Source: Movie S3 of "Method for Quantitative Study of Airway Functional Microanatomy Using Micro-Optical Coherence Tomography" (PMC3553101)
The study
The authors use micro-optical coherence tomography (µOCT), a reflectance method with about 1 µm axial resolution, to image living airway surfaces in cultured human bronchial cells and in excised pig and human trachea, without dyes or added particles.

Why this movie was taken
To test whether the method, used on cultures and pig tissue, also suits intact human tissue. The trachea came from a donor lung not used for transplantation; it was carried in ice-cold medium and brought to room temperature before imaging. No treatment is described in the text. Single greyscale panel, a vertical cross-section through the tissue with the air side at the top; brightness is natural light reflectance, with no marker. Printed frame rate 16 fps, clock 0.06 to 5.00 s, 80 frames. Scale bar 100 µm.

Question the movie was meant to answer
What anatomy and what motion, if any, can be seen at and below the surface of human tracheal tissue?

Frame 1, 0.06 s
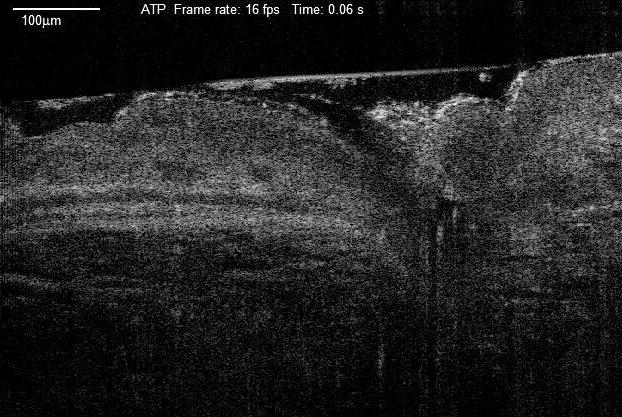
This is the lining of a human trachea, a living mucociliary surface. In such tissue, ciliated cells beat within a thin periciliary liquid and drive the overlying mucus toward the larynx, while goblet cells and submucosal glands supply mucus and fluid. The epithelium rests on a basement membrane and fibrous lamina propria, which glands reach through by ducts. The movie asks whether cilia, mucus or duct contents still move in this donor tissue. If the unexplained "ATP" label means added nucleotide, purinergic signalling could raise beating and secretion, but no treatment is documented.

At the outset the mucosa is folded but its surface is largely continuous. Liquid bridges its hollows beneath a thin reflective air–liquid boundary, about 30 µm deep in the main pool and much thinner over the crests. That is deeper than a normal periciliary layer, so fluid has probably collected in the folds. Over the left mound's crest, a beaded rim lies about 5–6 µm above a thinner parallel line, roughly a cilium's length, so the pair could be ciliary tips and the cell surface. Clumps beneath the boundary and a suspended fleck are probably mucus or shed cells. Between two mounds, an oblique cleft runs down into the tissue, with bright material along one side; it could be a gland duct or simply a deep fold. The bands under the left mound lie about 100–160 µm down, too deep for the basement membrane, and fit fibrous lamina propria. One frame cannot show whether cilia are beating or mucus is flowing.

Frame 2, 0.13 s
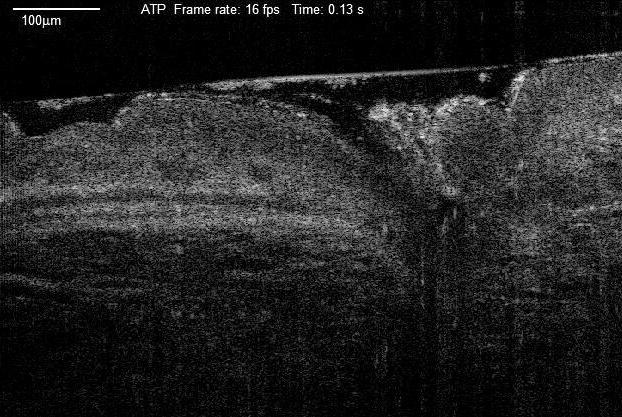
The epithelial surface and the cleft contents both rearrange within a single frame interval, while the tissue beneath them holds still. The rim along the left mound's crest thins and dims, and a bright patch appears lower on the shoulder that slopes toward the cleft. In the cleft, the scattering material on the far wall looks more compact at its upper end, and oblique streaks lead from it toward the deep end. The fine texture of the lamina propria, the air–liquid boundary and the suspended fleck keep their places, so neither whole-tissue drift nor general image noise explains the change.

Cilia are a likely cause on the mound, because only the outermost few micrometres change. Mucus or cells in the cleft may be stirred by cilia on its walls. Airway cilia typically beat at several to over ten cycles per second, so one 60 ms step can span much of a stroke. Two frames show neither direction nor rhythm. The streaks fit contents lying along a duct, but a fold lined by epithelium remains possible. No mucus transport is visible yet.

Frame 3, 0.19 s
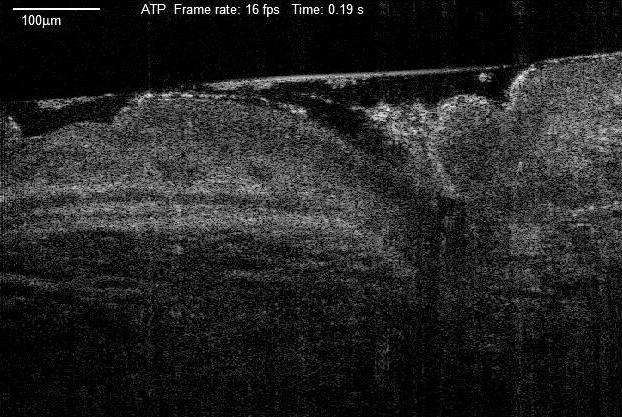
The left mound's surface goes on changing in a layer only a few micrometres thick, as beating cilia would make it do. Its crest rim, thin a frame ago, brightens into a beaded line, and the patch on the shoulder now lies about 4 µm nearer the air. The thin strand suspended above that shoulder stays where it was. In the cleft, the clump at the top of the far wall has loosened into several smaller patches in almost the same place, and the tip of the deeper streak has dimmed, so the compaction noted earlier was fluctuation and not a lasting shift.

The far wall of the pool, beside the fleck, shows a smoother, rounded edge, perhaps because its cilia reflect differently. The fleck has moved less than about 0.2 µm since the start. In human bronchial explants imaged by this method at 37 °C, mucus averaged about 0.8–1.6 mm/min (PMC11444503), or 1–2 µm per frame, so even that modest transport is absent from this pool in the plane, although flow across the plane could be missed. Three frames cannot yet show a rhythm.

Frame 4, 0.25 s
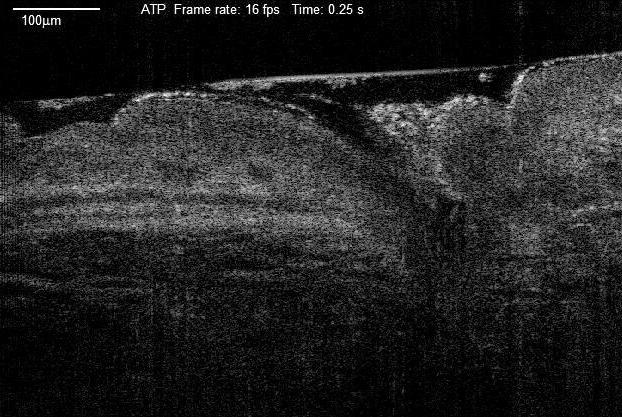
The crest of the left mound now carries its brightest, most continuous rim so far, while the shoulder's patch has thinned into a line standing slightly clear of the tissue beneath. A finer line about 5–6 µm under the crest rim has not moved. A changing layer of about a cilium's length above a fixed surface fits ciliary strokes better than tissue motion. The suspended fleck, the air–liquid boundary and the strand above the cleft mouth keep their places.

The far side of the cleft is rearranged again. Its clump has merged into a broader patch against the small mound, the bright streak fades in its middle, and its tip lies about 3 µm deeper and slightly farther from the left mound. The texture inside the small mound has not shifted measurably, so the mound itself is not leaning and only its outer rim has changed. Mucus or cells moving locally in the cleft, or a ciliated wall changing its reflection, are therefore the better explanations. The bright rim on the pool's far wall has thinned. Neither a rhythm nor duct outflow is established.

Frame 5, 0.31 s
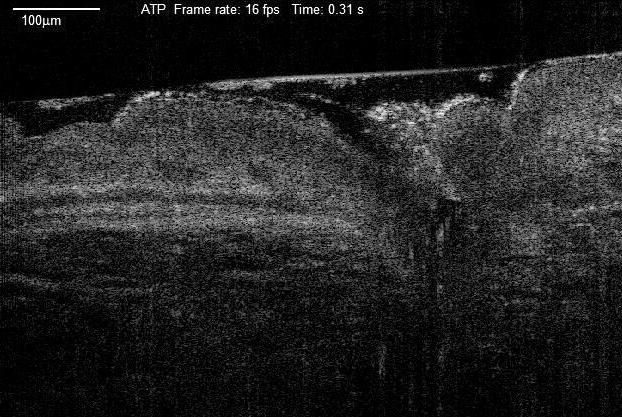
The shoulder of the left mound has gone dim again after brightening, while the crest rim is still bright but past its peak, so neighbouring stretches of surface are at different phases. This fits patches of cilia beating out of step, although a single rise and fall is not yet a rhythm. The stroma of both mounds stays fixed to within a fraction of a micrometre, so the tissue is not flexing.

The cleft contents change once more, but the tip of the bright streak stays within about 2 µm of its last position and has not swung back toward the left mound. Motion there seems to be local reworking, without flow along a duct. The small mound's shoulder and the pool's far wall have regained bright rims, probably as their cilia change angle or phase. Below the cleft, a reflector has brightened in the dark patch under the deep tip; its upper part is slightly oblique, so it is probably a real structure, with upright streaks below it that may be optical. No net mucus transport is visible.

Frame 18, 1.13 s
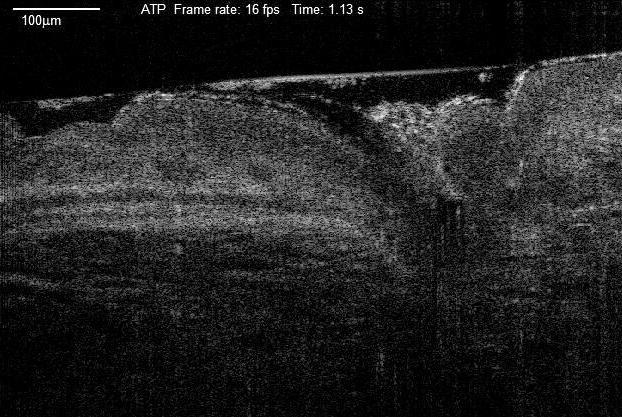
The cilia are most likely beating: over the last 0.8 s the left mound's rim brightens at about 0.44, 0.69 and 1.00 s, an apparent rhythm near 4 Hz. The flicker is confined to a layer about 5–6 µm above a fixed line at the cell surface, close to a cilium's length. The shoulder pulses about as often but out of step with the crest. At 16 fps a beat near 12 Hz would look the same, so the true rate is open.

The beating moves nothing along the surface. In human bronchial explants at 37 °C, mucus averaged about 14–27 µm/s (PMC11444503), which would be 11–22 µm here, yet the fleck and the clumps under the air–liquid boundary have shifted less than 1 µm. The pool may be too deep to couple to the cilia.

The cleft contents fill the same wedge, and their texture tends to come back after about a quarter of a second, so they are probably rocked in place by cilia and not steadily reshuffled. Below the deep tip, a reflector brightens at about 0.38, 0.69 and 1.00 s and is now weak. It shows no advance toward the mouth.

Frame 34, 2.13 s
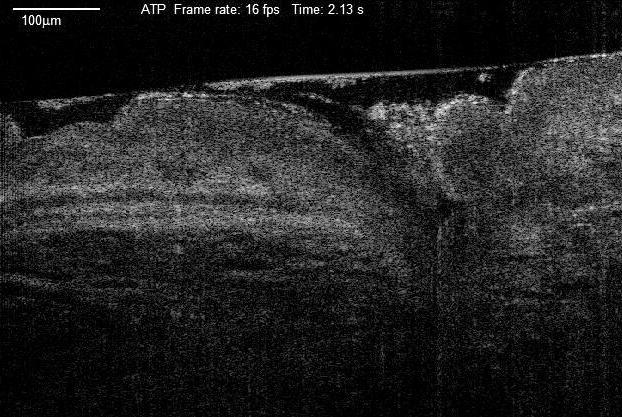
The ciliated surface keeps its beat, with five more pulses on the left mound's crest in one second, while nothing is cleared along the surface. The fleck and the clumps under the air–liquid boundary have shifted less than 1 µm in two seconds, a time in which mucus moving at 14–27 µm/s, as in warm human explants (PMC11444503), would cover about 30–55 µm. Beating without transport suggests that the cilia are poorly coupled to this pool, are too slow, or drive flow out of the plane.

The weakly scattering gap beside the left mound has neither widened nor closed. The bright wedge keeps its outline, and its texture still comes back about every quarter second, at close to the pace of the crest. This fits mucus or cells held against the wall and rocked by cilia, or a ciliated wall grazed by the imaging plane, rather than secretion leaving a duct.

Below the cleft's deep tip, the bright line bends obliquely, so it is a real reflector, perhaps a mucus strand or ciliated surface in a deeper lumen, with an optical tail beneath. It has brightened about every third of a second and shows no outflow.

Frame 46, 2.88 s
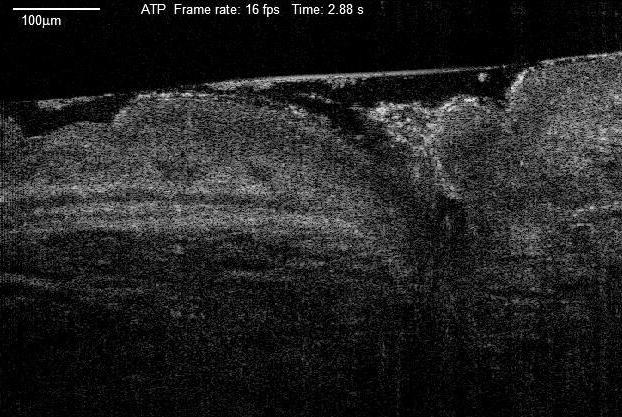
Cilia go on pulsing along the left mound at an apparent 4 Hz or so, and the pool beside the cleft is still not being cleared. After nearly three seconds the fleck and the clumps under the air–liquid boundary remain within about 1 µm of where they began, and the lamina propria bands have not moved at all. Agitation without transport therefore continues, although flow across the plane could be missed and individual cilia are not resolved.

The wedge between the gap and the small mound keeps its outline. Its bright grains now form a loose mesh near the mouth, with a thin seam along the mound, but arrangements of this kind recur about every four frames, so this is probably one phase of a repeated rocking motion and not a lasting regrouping.

Below the deep tip, the bent reflector was bright at about 2.4 and 2.75 s and is now only a weak trace within a dark patch. That is one dim phase of its recurring flicker, so it does not argue against a lasting strand or ciliated wall in a small lumen. Light altered by the moving material above could contribute. A gland duct remains unproven.

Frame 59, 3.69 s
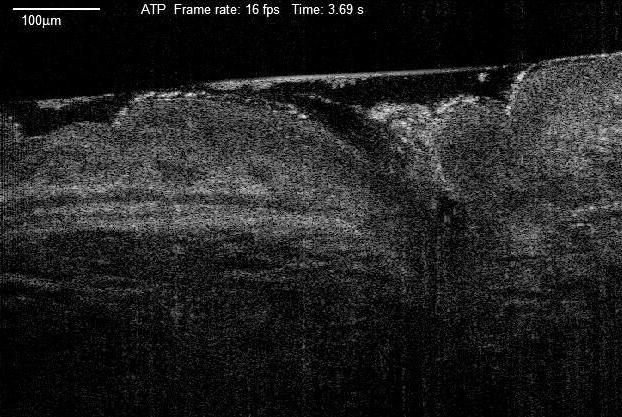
The mucosa remains in one steady working state: cilia flicker along its surface and rock the cleft contents, but nothing is cleared. The suspended fleck and the clumps under the air–liquid boundary lie within about 1 µm of their starting places after 3.7 s, and the lamina propria bands are fixed. The left mound's crest has pulsed at about 0.25 s intervals again. In sheep trachea, mucus transport stopped when beating fell below about 6 Hz (PMC7966670), so a true rate near 4 Hz could by itself explain the stasis; a faster beat aliased by the 16 fps sampling could not, and poor coupling through deep liquid would then be likelier.

The bright wedge keeps its outline against the small mound while its grains change and return, which still fits trapped mucus or cells stirred locally, probably by cilia.

Below the deep tip, a dark patch persists while reflectors inside it brighten, bend and fade, with peaks at about 3.1 and 3.4 s and only weak streaks now. A small liquid-filled lumen with moving contents or a ciliated wall is plausible, although shadowing from above could contribute. The reflectors show no steady movement toward the mouth, so duct outflow remains unproven.

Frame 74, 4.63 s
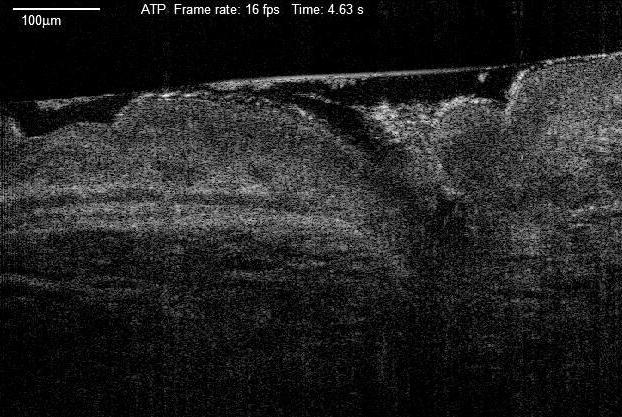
Ciliary pulsing continues on the left mound at an apparent 4–4.5 Hz, and the pool beside the cleft is still not being cleared. In 4.6 s mucus at the 14–27 µm/s seen in warm human explants (PMC11444503) would travel about 65–125 µm. Here the fleck and the clumps under the air–liquid boundary have crept only about 1 µm, all toward the left mound, while the lamina propria has not moved. So slow a creep could be the liquid surface settling or drying, or a very weak ciliary drag, but it is not effective transport.

The wedge keeps its outline while its grains shift and return about every quarter second, so the agitation is sustained but local. Cilia working against trapped mucus or cells remain the likeliest driver.

Below the deep tip, the reflector has nearly vanished again after brightening, bending and breaking up within about a third of a second. Its upright tail has faded with it, which fits the tail being optical. The persistent dark patch fits a small lumen with beating cilia or mobile mucus inside, but sampling at 16 fps could disguise a faster beat as this slow flicker. Whether it is a gland duct or the bottom of a fold remains unsettled.

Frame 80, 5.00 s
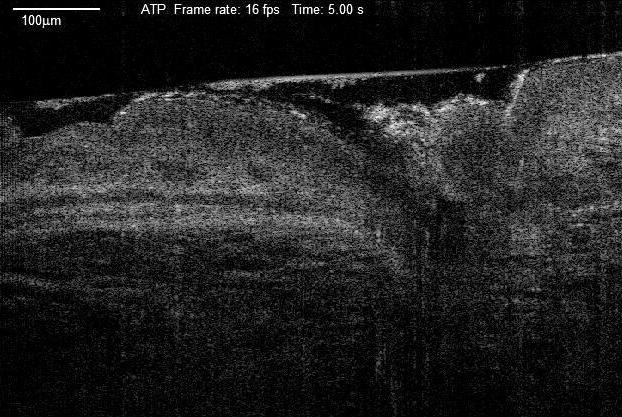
The suspended fleck makes its only abrupt move of the movie: between 4.81 and 4.88 s it hops about 3 µm toward the left mound and stays near its new place. The clumps under the air–liquid boundary and the stroma do not move with it, so this is a local slip, perhaps a tethering mucus thread giving way or a nudge from cilia, and not the start of bulk flow.

The surface rims still flicker and the wedge contents are still stirred in place, with the seam along the small mound sharpening and blurring without net advance. Below the deep tip, the reflector brightens, splits, gathers into one line, then breaks into faint streaks, again in about a third of a second. That recurrence fits cilia or cilia-driven mucus in a small lumen: a beat near 3 Hz is possible in cooled donor tissue, but a faster, aliased beat would look the same.

Faint upright streaks also cross the lower flank of the left mound, with no strong reflector above them, so such tails need not come only from the deep reflector; moving scatterers higher in the cleft may contribute.

Over five seconds this mucosa shows sustained ciliary-type motion without effective in-plane mucus transport or proven gland outflow.

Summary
The tracheal epithelium kept pulsing rhythmically for five seconds, most likely by ciliary beating, but the fluid and mucus pooled in its folds were not effectively carried along. On the left mound, a layer about 5–6 µm above a fixed line at the cell surface, roughly a cilium's length, brightened every 3–4 frames from 0.06 to 5.00 s, near 4.2 Hz on the crest and 4–5 Hz on the shoulder. The apparent rate differed by site: about 3–4 Hz on the small mound, 4–5 Hz in the upper wedge of the cleft, and 2.4 Hz on the pool's far wall. The stroma stayed fixed to within a fraction of a micrometre.

Material in the cleft was rocked in place, its texture tending to return after about a quarter of a second. Reflectors below its deep tip recurred about every third of a second through most of the movie, probably also driven by cilia. The suspended fleck and the mucus clumps crept about 1 µm toward the left mound, and the fleck alone hopped a further 3 µm near 4.88 s. No gland outflow was established.

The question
Partly answered. The anatomy is clear: a folded epithelial surface, liquid pools with probable mucus, an oblique cleft and layered lamina propria, all visible at 0.06 s. Rhythmic surface motion is clear at several sites. Cilia are its likeliest source, though individual cilia are not resolved and 16 fps cannot exclude a faster, aliased beat (about 12 Hz would look like 4 Hz). In human bronchial explants at 37 °C, cilia beat at about 8 Hz and moved mucus at 14–27 µm/s (PMC11444503), which would be roughly 70–135 µm here. Nothing like that happened in this plane, although flow across it could be missed. In sheep trachea, transport stopped below about 6 Hz (PMC7966670), so a true rate near 4 Hz, as might occur in cooled donor tissue, could explain the stasis; deep liquid is another possibility. Whether the cleft is a gland duct stays open.

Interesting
First, a thin strand, probably mucus, stays at a constant height roughly 10–20 µm above the pulsing shoulder, while its brightness pulses faintly, by about 5%, near 4 Hz. The cilia may beat beneath it, disturbing it without carrying it. I am confident of the separation, less of its meaning. Removing excess liquid and tracking transport along several planes would test this.

Second, surface pulses on the crest, shoulder and small mound usually appear deeper first, then nearer the air about one frame later. This could be the stroke and recovery of cilia, or successive tufts passing through the plane. The order is fairly clear, but aliasing could reverse it. Imaging above 60 fps along and across the beat direction would settle it.

Third, the deep reflectors recur at about 3 Hz, slower than the left mound but faster than the pool's far wall. Neighbouring ciliated fields may therefore beat independently, or different fast rates may be aliased differently. My confidence in the cause is low. High-frame-rate imaging of each site, then histology for cilia and duct epithelium, would distinguish these, and documented ATP addition could test whether each accelerates.

